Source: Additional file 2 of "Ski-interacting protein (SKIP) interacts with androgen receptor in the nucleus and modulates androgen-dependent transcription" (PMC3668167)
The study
The authors study the androgen receptor (AR), a hormone-activated transcription factor, and the transcription/splicing cofactor SKIP, using reporter assays, co-immunoprecipitation and FRET imaging in cultured mammalian cells.

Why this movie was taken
It is the live FRET experiment. Serum-starved BHK cells (hamster) transiently co-express AR-ECFP (donor) and EYFP-SKIP (acceptor), and are filmed by confocal microscopy after 10 nM DHT, an AR ligand, is added in frame 1. Cells with larger SKIP-positive nuclear structures were chosen for FRET. Left, green: donor channel (AR-ECFP). Middle, colour-coded: calculated FRET index (sensitised acceptor emission, crosstalk corrected), which reports close proximity of the two tagged proteins. Right, yellow: acceptor channel (EYFP-SKIP). The clock in the middle panel is in seconds; the last frame reads 988.66 s. No scale bar or colour scale is shown. Only the left panel is visible in the first frame and only the middle and right panels in the last, so it is unsure whether the panels are always in step.

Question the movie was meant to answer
Do the distribution of AR-ECFP, the FRET signal and the EYFP-SKIP signal change after DHT, and if so where and when?

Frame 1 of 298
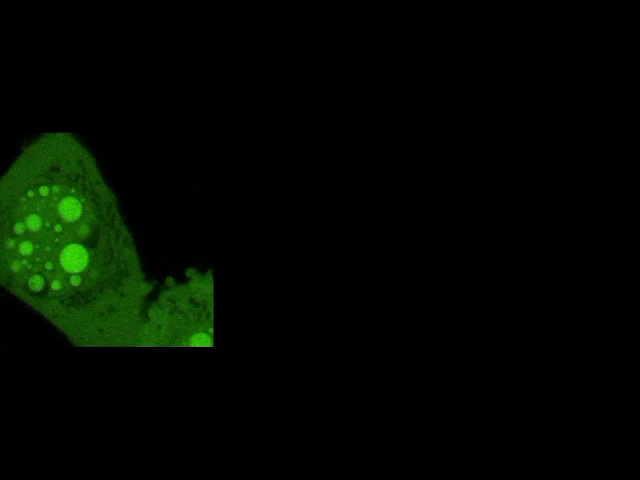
The androgen receptor (AR) is a transcription factor that, without hormone, is usually held in a ligand-receptive state by Hsp90-type chaperones, much of it in the cytoplasm. DHT binding reshapes its ligand-binding domain, promotes nuclear import and creates surfaces for cofactors. SKIP is a nuclear cofactor linking transcription to splicing. The experiment asks whether DHT moves AR or brings it within FRET range, under about 10 nm, of SKIP; sharing a compartment would not by itself show that.

At DHT addition, AR-ECFP fills the cytoplasm and, at a similar level, the nucleoplasm, so the starved cell has not cleared its receptor from either compartment. Yet AR is already concentrated in about twenty round nuclear bodies, from small dots to two very large spheres, and a neighbouring cell has a similar bright body. Hormone has hardly had time to act, so this enrichment probably precedes it. The bodies are probably the SKIP-positive structures for which cells were chosen, but SKIP is not shown yet. Their smooth, round outlines suggest condensate-like assemblies, perhaps favoured by overexpression; shape alone cannot prove this. Unlabelled pockets beside some bodies may be nucleoli. With no FRET image yet, AR–SKIP proximity before hormone remains unknown.

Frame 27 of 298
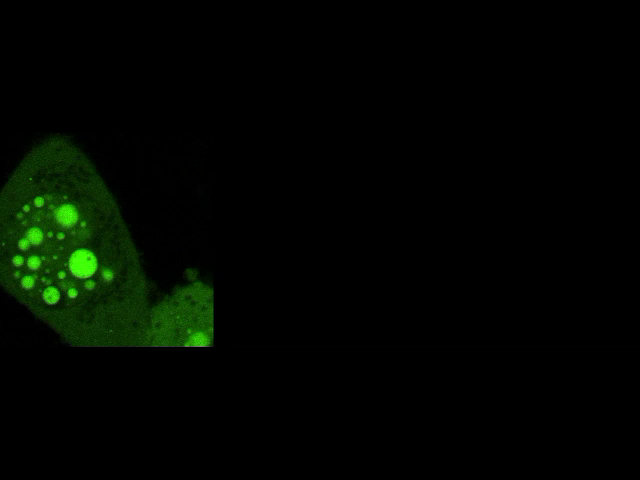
AR is leaving the cytoplasm and collecting in the nuclear bodies, the redistribution expected once DHT-bound receptor is imported. By about four minutes the cytoplasm has lost roughly two fifths of its AR-ECFP signal while most bodies brighten; the largest sphere does so clearly by frame 10 and then nears display saturation. Bleaching cannot produce these opposite changes, and the neighbouring cell's cytoplasm, under the same light, loses only a few percent. Focal drift still brings some bodies in or out of view. The nucleoplasm between bodies does not fill up but falls by about a third, so the bodies probably draw on the existing nuclear pool as well as on newly imported AR, perhaps through SKIP or another body component.

The largest sphere gains signal with little growth, which fits AR loading into an existing scaffold rather than building a new one. It now shows a small AR-poor pocket, as another body did at the start, so the interior is not uniform. Two touching bodies stay distinct, so rapid liquid fusion is not evident, though they may lie at different depths. The neighbour's margin carries rounded blebs from frame 1, smooths by about frame 13 and blebs again, so it was unstable before DHT could plausibly act. FRET and SKIP remain unseen, so this shows relocation, not AR–SKIP proximity.

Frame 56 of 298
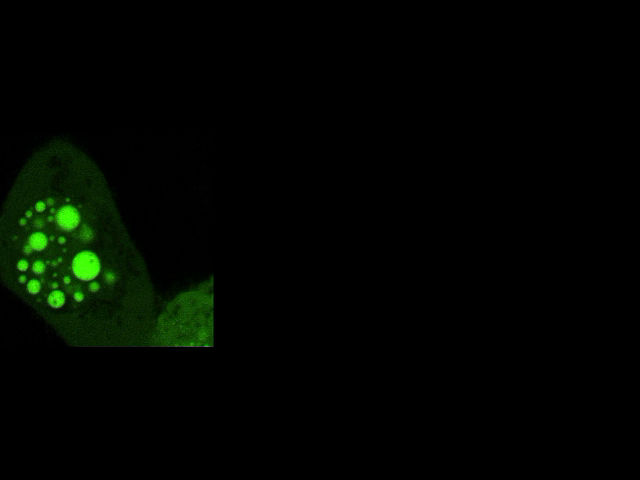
AR keeps shifting from the cytoplasm into the nuclear bodies at a substantial though slowing pace. The cytoplasm loses about another third of its remaining signal and the upper large sphere and left-hand body brighten, while the neighbour's cytoplasm, under the same light, falls by only about a tenth; most of the loss is therefore AR leaving, with a smaller share from bleaching. The nucleoplasm between bodies falls by roughly a further fifth, so imported receptor still does not build up in a free nuclear pool, consistent with rapid capture or retention in the bodies. The largest sphere has been near display saturation since about frame 9, so further loading there is hidden.

The bodies keep their number, spacing and size roughly constant, apart from those drifting through focus, so AR is probably still filling existing assemblies. The smaller member of the touching pair fades as its partner stays sharp, supporting different depths rather than fusion. AR-poor pockets persist in the largest sphere and the lowest large body, suggesting stable internal domains that exclude AR; their contents are unknown. SKIP and FRET are still not shown, so binding remains untested here.

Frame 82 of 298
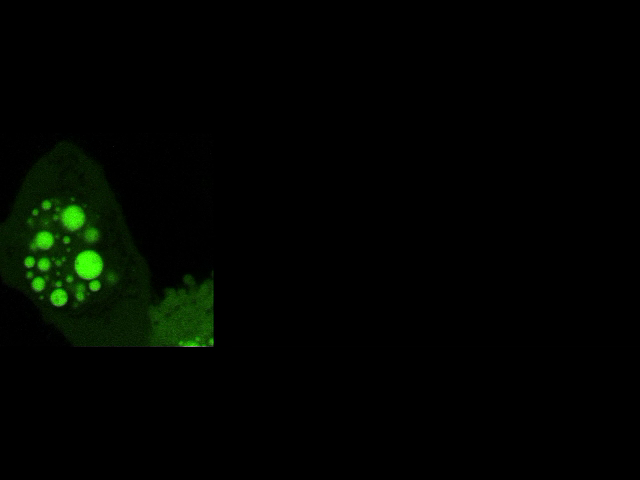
AR is approaching its new distribution: the filmed cell's cytoplasm still loses about a quarter of what remained, but this is now a small amount, while the nucleoplasm dims little more and the large bodies roughly hold their size. Import has probably slowed as the cytoplasmic pool runs down. Several large bodies dim by about 5–8%, close to the roughly 5% lost from the neighbour's cytoplasm, so that part is probably bleaching; saturation in the largest sphere could hide further change. The lowest body's AR-poor pockets become hard to see while those in the largest sphere persist. With small bodies also fading or appearing as focus shifts, this weakens the earlier suggestion that all such pockets are stable.

The neighbouring cell starts blebbing again: its edge, smooth at frame 56, roughens by about frame 65 and pushes out rounded blebs, as it had earlier in the film. Blebs form when contractile pressure lifts membrane from the actin cortex; light stress, early cell death or rounding could cause this, and the cell filmed for FRET does not bleb. AR-ECFP fills the blebs, so they contain cytoplasm. That cell's behaviour is not evidence of a DHT response.

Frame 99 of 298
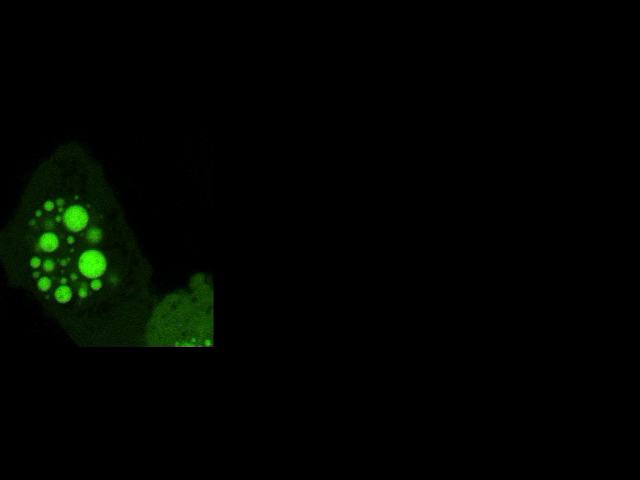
AR is close to a steady distribution in the filmed cell: the bodies keep their brightness, the nucleoplasm stays dark and the cytoplasm dims by only about a tenth. Little more receptor is visibly moving, although saturation still limits what the largest sphere can show. AR-poor pockets are visible in the lowest body as well as the largest sphere, so their apparent loss was probably focus or noise, and lasting internal domains look likelier again.

The bodies draw gradually closer together without merging; most spacings across the nucleus shrink by about 2–5%, as the left margin of the cell also changes shape. This suggests that the nucleus is compacting slightly or tilting; shrinkage from stress is possible, and a DHT effect is not shown.

The neighbouring cell changes faster. Between about frames 86 and 90 its many small blebs give way to a smooth margin with one or two broad bulges. Its edge smoothed in the same way near frames 13 and 56 before blebbing again, so this probably reflects another round of bleb retraction rather than a final loss of cortical grip, although continued stress or injury remains possible. AR–SKIP proximity remains unseen.

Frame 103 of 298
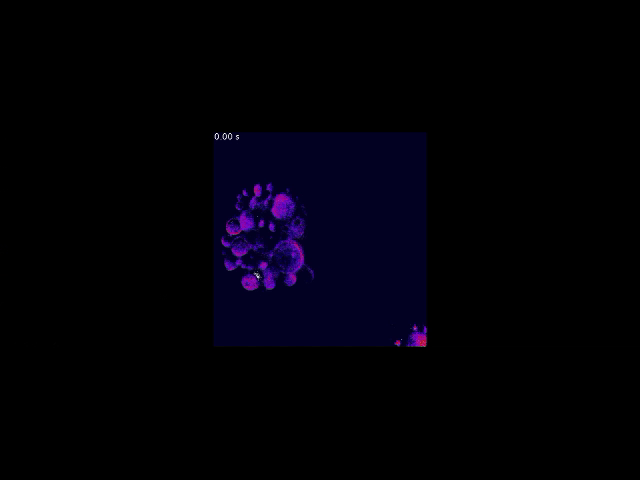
At the start of the FRET series, some AR already appears to lie close to SKIP inside the nuclear bodies. The clock reads 0.00 s, so the film has returned to DHT addition; the missing donor image is not AR loss, and this map belongs with frame 1, not with the later, AR-loaded bodies. Most bodies carry a mostly low to intermediate index, assuming warmer tones mean higher FRET. This supports the guess that they contain SKIP and suggests some contact without added hormone, though residual crosstalk or crowding by overexpression could contribute.

The cytoplasm, rich in AR at this time, and the nucleoplasm between bodies show almost no FRET, as expected if SKIP is concentrated in the bodies. The largest sphere has a weak interior and a stronger, one-sided rim, so contact may favour its surface; movement between channels could also make such crescents. The neighbour's nuclear bodies also give FRET, so it probably expresses both proteins.

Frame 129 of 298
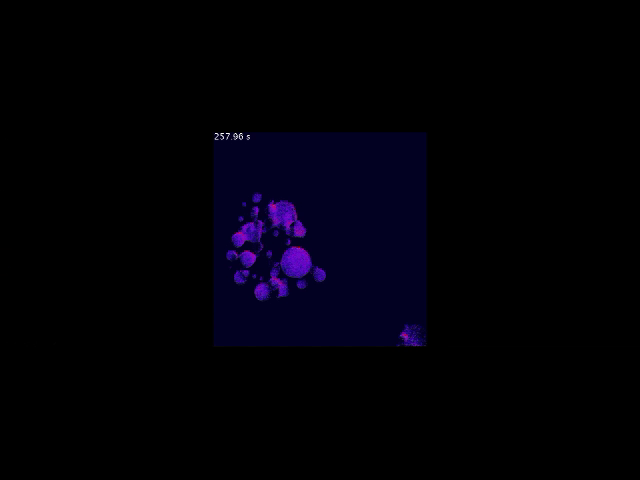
AR and SKIP probably come into closer proximity within about 90 s of DHT, but the rise in FRET is transient. The map at 43 s repeats the one at 0 s exactly, so the starting level rests on one image whose time is uncertain. By 86 s the index has risen in most bodies and nearly doubled across the nucleus; it then falls, clearly from about 172 s, and by 258 s several bodies are at or below their starting level, though not the largest sphere. If the two series share a timescale, the rise matches early AR loading into the bodies. The fall is not explained by AR leaving, because the donor stayed high there. AR–SKIP complexes may rearrange, or AR may outnumber SKIP; acceptor bleaching or focus drift could also lower the index.

The largest sphere shows a strong rim around a weak core at 86 s, is almost filled by 129 s, and is uniform and highest near 172 s before dropping. AR-ECFP already filled that core at the start, so slow penetration of AR is unlikely. Contacts may form later in the core, but detector saturation or over-corrected crosstalk in so bright a body could also hide them. The strongest crescents at 129 s share one side across many bodies, so they are probably movement artefacts. The nucleoplasm stays almost FRET-free, and the neighbour's erratic signal probably reflects motion.

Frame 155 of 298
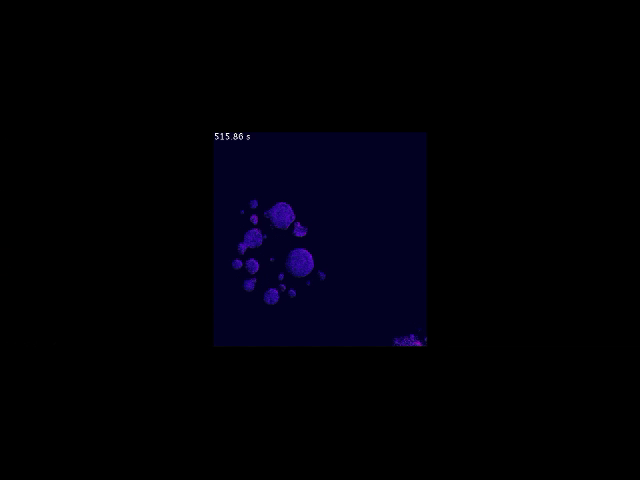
AR–SKIP FRET keeps falling throughout the nuclear bodies, more slowly and evenly than before. The largest sphere is already below its earlier peak, barely changes between 258 and about 301 s, and then declines with the others to a low, nearly uniform level by 516 s. Its fall is not clearly delayed, since several smaller bodies also pause before 301 s. The shared decline, in bodies of every size, points to something acting on all of them. Gradual EYFP bleaching is a strong candidate; AR–SKIP complexes loosening or changing geometry is another. FRET remains in the bodies, so the proteins have probably not separated completely, and none appears in the nucleoplasm.

The left-hand bodies edge inward, and several small ones fade out, probably through focus drift or signal falling below threshold rather than dissolving. The larger bodies stay separate, arguing against rapid fusion. The one-sided rims at 473 s largely vanish by 516 s, supporting movement as their cause.

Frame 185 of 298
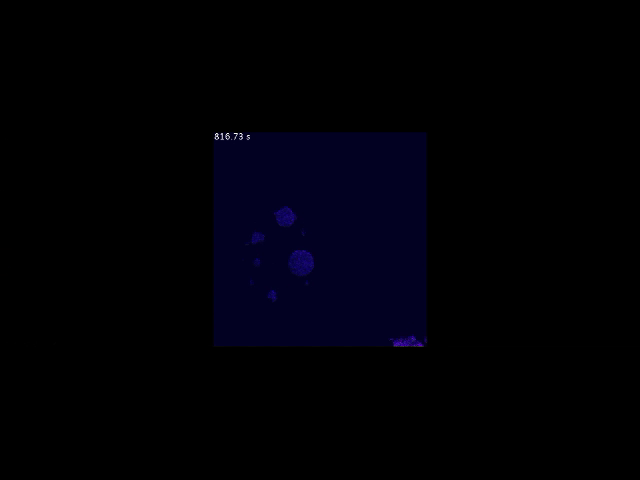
AR–SKIP FRET keeps fading in the filmed nucleus until only the largest bodies carry an obvious, very low index. Small bodies drop out first, while the largest sphere keeps an even signal to 817 s, at about half its 516 s level. The decline is smooth from step to step, with no sudden drop that would mark a new, faster process.

The FRET-positive areas of the upper sphere and left-hand body also shrink by half or more, while the largest sphere loses much less. If the series share a timescale, AR stayed concentrated in the large bodies this late, so wholesale dissolution is unlikely. Focus drift across bodies at different depths, or weak pixels falling below threshold, probably explains it.

The neighbour dims too but keeps a higher index, so field-wide EYFP bleaching may not be the whole cause, although its movement can bring new material into view. Bleaching and loosening AR–SKIP contacts remain unresolved without the acceptor image.

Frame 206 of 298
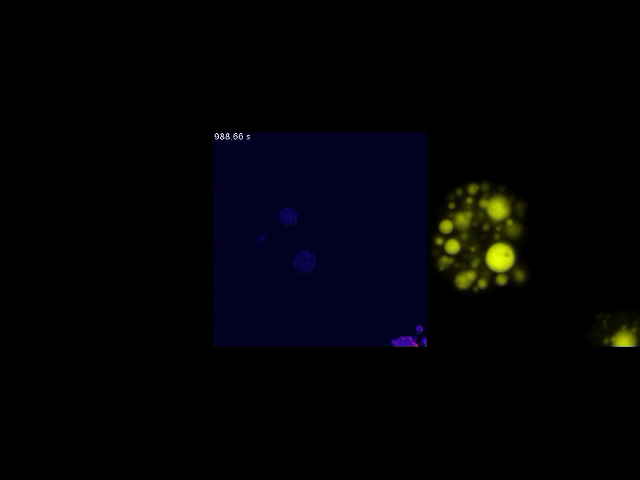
AR–SKIP FRET in the filmed nucleus sinks almost to background by 989 s: the lowest body drops out, the left-hand body shrinks to a sliver, and only the two large spheres keep a faint, even index. The neighbour's index instead rises, with hot spots and a separate round piece from about 860–900 s, probably because its damaged contents are moving.

SKIP now appears for the first time, and it confirms that the bodies are SKIP assemblies. EYFP-SKIP fills them from dots to the largest sphere, with little in the nucleoplasm and none visible in the cytoplasm. This image probably belongs to DHT addition despite the stopped clock, because the bodies are not in their late FRET positions and the neighbour still has an intact round body. It therefore cannot yet separate bleaching from loosening contacts.

SKIP fills the largest sphere's core, so the weak early FRET there was not due to missing SKIP. Small SKIP-poor pockets in that sphere resemble its AR-poor ones, so some domains may exclude both proteins.

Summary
AR-ECFP is a hormone-driven transcription factor, and EYFP-SKIP forms round nuclear assemblies that probably capture and retain it. The film shows three series in turn. Body positions drift along the same path in the donor and SKIP series, and broadly in the FRET series, so each restarts at DHT addition with steps of about 43 s; donor frame 56 is then about 560 s and frame 99 about 990 s.

At DHT addition, AR filled cytoplasm and nucleoplasm but was already concentrated in the SKIP bodies (frames 1, 206). AR then drained from the cytoplasm, to about half within 5–7 min and about a quarter to a third by the end, while the bodies brightened. The neighbour's cytoplasm, under the same light, lost only about a fifth, so bleaching explains little of this unless rounding concentrated its contents. The nucleoplasm also darkened, so free receptor there was probably captured too. In PC3 and HeLa cells given another agonist, AR translocation took 20–30 min (PMC4776155).

FRET was low to intermediate at first, rose by 86 s, fell generally from about 172 s and was nearly gone by 989 s. SKIP stayed in the bodies, with none visible in the cytoplasm, but its signal fell steadily to about a seventh of its start in the largest sphere (frames 206–298, to about 900 s). Bodies drew slightly closer without visible fusion.

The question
AR distribution changes clearly, from cytoplasm and nucleoplasm toward the SKIP-positive bodies, mostly by frame 56. SKIP does not visibly redistribute; it dims in place, most simply by EYFP bleaching. FRET changes only within the bodies: present in the first map (frame 103, repeated unchanged at 43 s), higher at about 86–172 s, then declining. The rise occurred while SKIP was already dimming, so it suggests early AR–SKIP proximity, although motion, crosstalk correction and the missing vehicle control leave DHT unproven as its cause. From about 215 to 690 s FRET in the two largest bodies fell roughly in step with SKIP brightness, so most of the decline needs no loss of AR–SKIP contact.

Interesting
1. The largest sphere showed FRET at its rim first, filling inward by about 129–172 s, although AR and SKIP both already filled its core. Contacts may form later inside, but SKIP was near the display limit there, so saturation or over-corrected crosstalk may have hidden core FRET. Confidence in a biological cause is low. Test with unsaturated, fast, registered imaging and donor-lifetime FRET.

2. FRET faded while AR stayed concentrated and SKIP dimmed in proportion. Acceptor bleaching is the leading explanation, with moderate to high confidence; the colour-coded index allows only an approximate comparison, and part of the AR brightening may be donor released from quenching. Test with lower acceptor exposure, lifetime FRET and vehicle controls.

3. Some bodies contain pockets poor in AR, and the largest has similar SKIP-poor ones that persist late in the SKIP series. They could hold RNA or other proteins. Confidence is moderate that pockets exist, low on contents. Test with RNA and splicing-factor labelling at endogenous expression.

